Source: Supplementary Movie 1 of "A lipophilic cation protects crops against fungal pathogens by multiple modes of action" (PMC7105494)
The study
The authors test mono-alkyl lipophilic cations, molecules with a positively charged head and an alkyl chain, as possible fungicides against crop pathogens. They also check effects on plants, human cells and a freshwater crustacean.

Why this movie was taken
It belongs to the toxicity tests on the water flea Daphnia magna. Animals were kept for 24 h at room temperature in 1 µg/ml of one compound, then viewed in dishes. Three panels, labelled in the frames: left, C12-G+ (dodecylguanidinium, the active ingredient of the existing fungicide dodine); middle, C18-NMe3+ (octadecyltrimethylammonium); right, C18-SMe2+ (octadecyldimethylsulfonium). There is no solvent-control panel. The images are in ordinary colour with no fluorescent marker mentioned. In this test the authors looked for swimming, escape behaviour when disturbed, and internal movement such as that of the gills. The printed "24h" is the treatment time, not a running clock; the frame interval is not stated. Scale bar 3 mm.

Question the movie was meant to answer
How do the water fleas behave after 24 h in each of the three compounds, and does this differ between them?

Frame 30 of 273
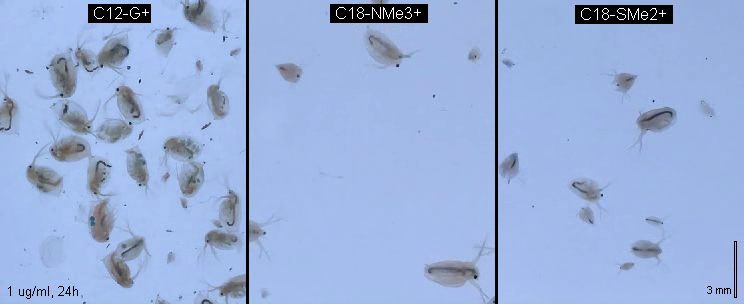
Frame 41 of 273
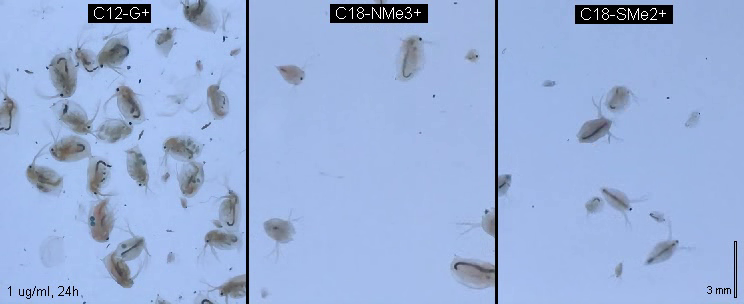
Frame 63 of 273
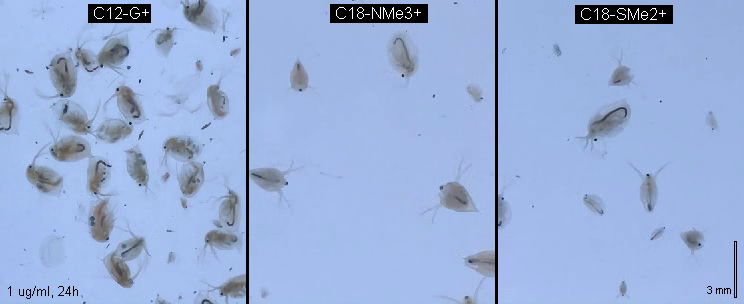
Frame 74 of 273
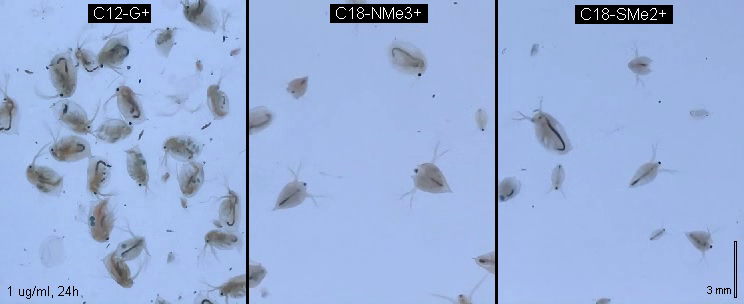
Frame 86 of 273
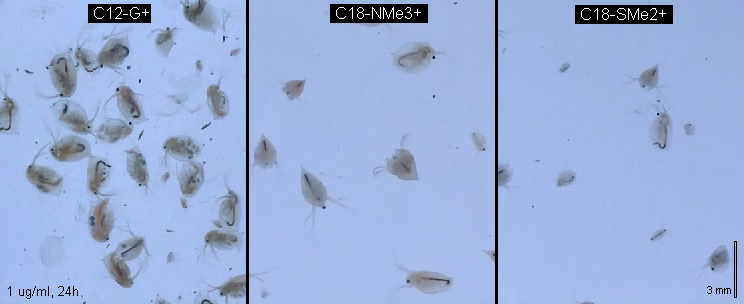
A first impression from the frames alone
One C18-NMe3+ adult makes a full, one-direction loop on its flank almost in place. Seen in sampled frames: the head points obliquely down and sideways (24), sideways (32), up (39), up and to the other side (47), to that other side (55), down (63), and back to the first side (78-86). The gut stays in profile, the same flank seems to face the viewer, and the body moves little. Earlier notes recorded pieces of this pivot; together they make at least one complete turn. The turn seems to go toward the back, judging by the eye, though that assignment is inference. Known: a Daphnia antennal stroke can pitch the body, and gravity normally helps restore upright posture. Inference: an animal on its flank in shallow water could loop because gravity does not oppose rotation in that plane. Repeated one-sided looping could instead be a mild neuromuscular or balance effect missed by scoring only swimming versus not swimming.

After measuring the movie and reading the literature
One water flea keeps somersaulting the same way
In the C18-NMe3+ dish, one adult water flea (1 of 3 adults followed side-on in the two C18 dishes) tipped backwards more than six full turns without reversing; with a single animal and no untreated film, the cause is unknown.

What is missing comes first: no solvent-treated animals were filmed, there is no side view, and light direction, depth and frame interval are not given. Cause therefore cannot be decided. What follows concerns one animal.

A Daphnia swims by beating its second antennae, and strokes can tip the body. The first reader saw one pale adult in the C18-NMe3+ dish turn full circle in sampled frames. Measuring the direction from body centre to eye in each resolved frame confirms this and extends it: 1.67 turns in the stated window and 6.31 over the movie, in steps with pauses, with 86 large steps one way, none the other, and at most 6 degrees of backtracking. Frames 177-184, where two animals touch, were read by eye. During the first two turns its centre stayed within 31 by 26 pixels, less than a body length.

The gut hook and eye place the turn toward the back: a backward somersault. The 'on its flank' description holds only in part. Near frames 19-29, 91-101 and 197-204 the animal is seen head-on or obliquely, so it loops in a tilted plane.

Sustained looping appeared in 1 of 3 adults followed side-on. One of the others reversed and one turned about 280 degrees toward its belly. Pooled neighbours turn equally both ways: about 894 against 949 degrees in this dish and 1241 against 1147 in the sulfonium dish. Four single short tracks are nevertheless one-sided, all below one net turn (automated and rough, and it missed the 280-degree turn). One speck shifts slightly when two animals pass it, but brief local movement cannot give six turns.

I favour ordinary stroke-driven pitching in a tipped animal (about 50%), lowered because two of three side-on adults did not do it; stroke timing was not measured. Individual injury or state (20%), a compound effect (10%) and a light response (10%) stay open. The dose is near the EC50 of 1.61 ug/ml, but one animal without a control supports nothing about the compound.

The paper scores motility, escape and internal movement. Its text, Fig. 8, the supplement and the reviews, where searched, do not mention turning. The nearest paper opened, PMC3966788, lists looping paths as a swimming pattern; erratic swimming under toxicants is also known (PMC3344683). What remains new is only the measured, one-way, in-place pitching of one animal. It is a curiosity worth a controlled test, not a toxicity finding.

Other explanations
1) Individual injury, antenna or eye asymmetry, age or moult state (about 20%). For: only this animal turned persistently (1 of 3). Against: both antennae are visible and change position. Untested: stroke symmetry.
2) Mild compound effect on muscles or balance (about 10%). For: 1 ug/ml is below but near the C18-NMe3+ EC50 (1.61 ug/ml in Table 1, about 2 in the text), and the paper saw a slight mitochondrial effect. Against: pooled neighbours in the same dish turn both ways equally. Untested: no solvent film.
3) Light-direction response, turning the back to light from below (about 10%). Based on recalled knowledge; searches 12 and 34 found nothing. Against: the loop never settles and the other two side-on adults do not do it. Light direction is unknown.
4) Artefact such as camera rotation, water swirl, tracking or sampling (about 2%). Against: pooled neighbours are balanced, every resolved frame was measured, and a nearby speck stays in place by eye for most of the movie. Counter-evidence: that speck shifts by roughly 8 px at about frames 178-182, when two animals pass it, so local water movement or contact exists there; it lasts a few frames and cannot make six turns.
5) Trapped in the surface film (about 3%). Against: it tilts out of plane and later drifts.
About 5% is left for causes not listed.

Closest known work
Nearest opened: PMC3966788. Daphnia magna, no toxicant in the passages read; 'looping', a swirling or spiral-like path, is one of three swimming patterns. Same: repeated looping is ordinary Daphnia behaviour. Left as new: frame-by-frame, one-way backward pitching almost in place for 6.31 turns in one exposed animal.
PMC3344683 (opened): silver-exposed D. magna scored normal, erratic, bottom or surface, with 100% normal in controls. Same: abnormal swimming in live animals. Differs: no signed rotation, other toxicant.
PMC3832431 (opened): 3D trajectories under nano-TiO2; no one-way pitching in the passages read.
PMC6570677 (abstract only): an antibiotic lowers turning angle; not signed rotation.
Spinning in pesticide-exposed Daphnia is recalled from older literature but was not found; a lead only.

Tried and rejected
Mask-only orientation failed at the title box, so the eye was used. The first tracker jumped to a neighbour at frame 110; later output was discarded and tracking restarted at 110 and 185. Panel-wide rotation was rejected on pooled sums. A common same-direction rule for side-on animals was rejected. The claim that neighbours show no individual bias was dropped: some short tracks are one-sided. The claim that all debris is still was dropped: one speck shifts at about 178-182. The auto-tracker missed the 280 deg SMe2 turn, so a check is only a rough comparison and may miss other loops. C12-G+ animals are immobile and no control. No rate per second is given because the frame interval is unknown.

